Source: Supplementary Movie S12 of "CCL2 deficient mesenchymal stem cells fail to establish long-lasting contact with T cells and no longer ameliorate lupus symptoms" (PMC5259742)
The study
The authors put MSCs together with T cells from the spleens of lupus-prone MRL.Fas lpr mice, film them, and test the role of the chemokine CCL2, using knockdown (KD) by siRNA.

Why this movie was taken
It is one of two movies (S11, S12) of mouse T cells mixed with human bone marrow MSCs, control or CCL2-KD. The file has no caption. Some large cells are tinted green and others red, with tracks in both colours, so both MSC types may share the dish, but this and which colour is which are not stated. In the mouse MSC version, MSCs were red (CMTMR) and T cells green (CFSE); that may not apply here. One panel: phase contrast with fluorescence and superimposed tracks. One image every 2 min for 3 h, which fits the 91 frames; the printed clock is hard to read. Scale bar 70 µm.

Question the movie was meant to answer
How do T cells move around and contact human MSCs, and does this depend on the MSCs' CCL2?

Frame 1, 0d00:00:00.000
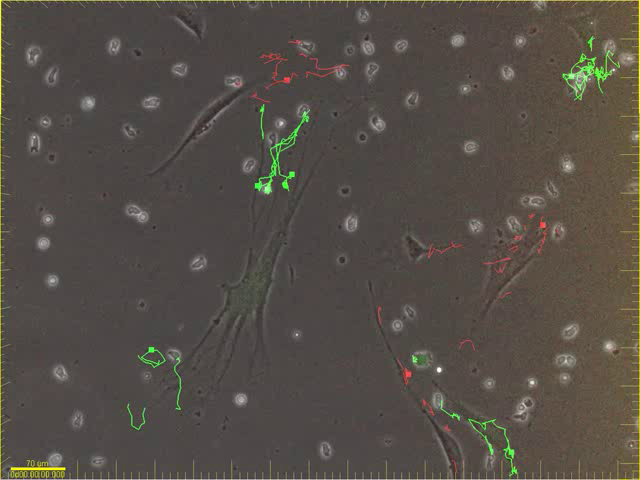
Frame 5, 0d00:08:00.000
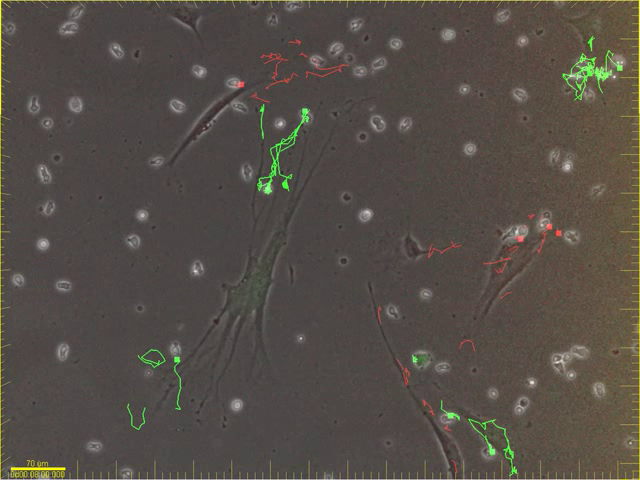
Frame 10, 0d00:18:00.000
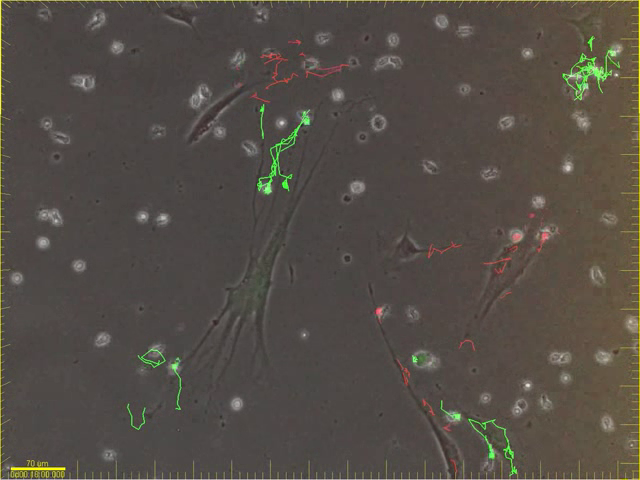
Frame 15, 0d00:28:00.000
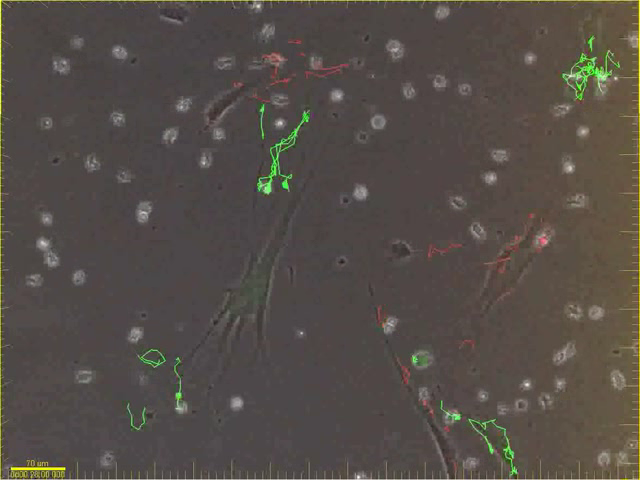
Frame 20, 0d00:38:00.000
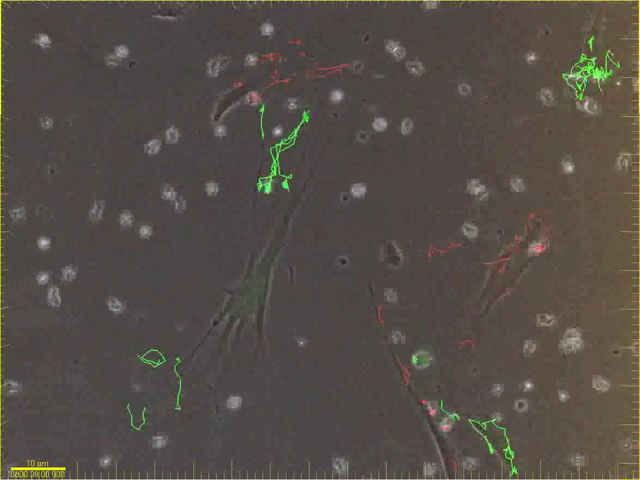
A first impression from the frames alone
The longest T-cell holds are on the trailing side of moving MSCs, and the holding site stays fixed in the dish as the MSC body moves away. Seen: the large green-labelled MSC's body shifts toward its lower fan while its upper processes thin. The two deep T-cell sites between those processes keep nearly the same dish position. On the slender, red-labelled MSC, the longest marked hold (about 54 min) was also at the end being withdrawn. By contrast, T cells reaching the large MSC's body or lower fan mostly passed on. Inference: T cells may be held by retraction fibres, deposited matrix or vesicles left behind by the MSC, and not by chemokine from the cell body. Established: migrating cells leave adhesive retraction fibres, and in other systems vesicles on such fibres carry chemokines. If so, residence depends on MSC polarity and migration, which would confound a comparison of control and CCL2-KD labels. Caution: there are few sites, the deep sites had more than one occupant, and a stuck or unhealthy T cell could also stay put.

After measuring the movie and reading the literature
T cells linger on moving stem cells' tails
In 2 of 5 moving human stem cells we could score, mouse T cells stayed in place while the stem cell's body moved 54-62 µm away, but too few cells were filmed to show that tails hold T cells better than fronts, and stationary T cells are common elsewhere in the dish.

The test that the claim needs, dwell time at front, rear and trail over many moving MSCs, cannot be run here; where fixed holding could be scored it held in 2 of 5 MSCs.

For the large green MSC it is real. Its body travels about 62 µm in three hours over a dish that does not drift, while two T-cell sites between its upper processes stay within a couple of pixels. The left is occupied from the start to about frame 78, with possible exchange at frames 36-50; the right from about frame 46 to the end. The left process loses its visible link to the body around frames 62-73. The left T cell leaves 10-35 minutes later by crawling, so it was not dead. The right site is still beside a connected branch. In S11, MSC-A moves about 54 µm and leaves T cells on vacated ground.

Three MSCs do not fit. The slender red cell's 54-minute hold is at its trailing tip, but the T cell moves about 31 µm with it. The lower-right red cell's tail is visited while retracting, yet no marked hold persists on its bare trail; one unmarked cell stays there and turns dark. S11 MSC-B has rear and front contacts of similar length. At the large MSC's own front, contacts last about 34 minutes, so they do not simply pass on. Away from MSCs, 11 of 16 gallery objects stay put for an hour or more, so stillness alone means little.

The supplement settles the colours: green is control and red is CCL2-KD, in one dish. Fig. S4a boxes these deep-site tracks and S4c plots control contacts up to about 180 minutes. The long holds are therefore ordinary control contacts in the paper's terms. I found no split by subregion and no dye swap. Unequal movement of the two labels could confound duration; nothing here shows that it does.

The simplest account, inferred, is that T cells adhere to anchored distal processes, which do not translate with the body. Retention by left-behind material is possible but untested. It is published in close form: human marrow MSCs leave retraction fibres and migrasomes carrying CXCL12 that attract and retain leukaemic and CD34+ cells. What would be new is only the T-cell version. It needs raw images, membrane labelling, blocking, swapped dyes and many MSCs.

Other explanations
1) Stationary T cells unrelated to the MSC, or chance, about 25%. For: 11 of 16 gallery objects are off-MSC and stationary 60 min or more. Against: two sites about 20 px apart among the same fibres, repeated visitors, and the left occupant later crawled off.
2) Left-behind material (retraction fibres, migrasomes, matrix, bound chemokine) actively retains T cells, about 15%. For: link lost before the left occupant left, 1 of 2 sites; T cells on vacated ground in S11 MSC-A; human marrow MSC migrasome networks attract and retain other haematopoietic cells. Against: no marked hold on the lower-right trail, where the only lasting cell turned dark; slender-cell hold follows the tip; MSC-B neutral.
3) T cells holding each other, about 10%. For: occupants meet and swap at f36-50. Against: mostly single occupancy in f1-31 and f54-78.
4) Overlay or tracking artefact: rejected for the deep sites, where bright cells lie under the overlay; possible for the leading-tip marker f77-89, or the T cell lies under the MSC there.

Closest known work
Nearest, opened: PMC9926842. Human marrow MSCs leave retraction fibres and migrasomes after migrating or after membrane retraction; these contain SDF-1/CXCL12 and attract KG-1a and CD34+ cells, blocked by AMD3100, with CD166-dependent retention. Same: human MSC, vacated fibre network, haematopoietic cells there. Left as new: only that mouse T cells sit in such places, seen at 2 MSCs without membrane label. Source PMC5259742 (opened): same contacts and durations, no subregion. Abstracts only: PMC11067256 (adipose stem cell migrasomes enriched in CXCL12 recruit stem cells), PMC11473597 and PMC9786993 (retraction fibres and migrasomes in general). No T-cell version surfaced in eight searches, which is not proof of absence.

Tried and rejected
Whole-frame registration for drift (fixed overlay forces zero). Debris patches (362,148) and (343,276) gave unstable registration, so drift rests on one patch. Automatic hold ranking: too many dead/round cells and overlay hits to give a rear-enrichment statistic. First S11 centroid locked on overlay halo and gave a false 'no motion'; a dilated mask recovered the shift with small patchy areas, backed by epoch images. Marker extraction gives compression-block false hits around f13-24, so only runs also seen in crops were used. Process contrast at y=255 rises again to -6.7 at f86-91; I attribute it to the halo of a passing T cell near (242,258), not a restored fibre.

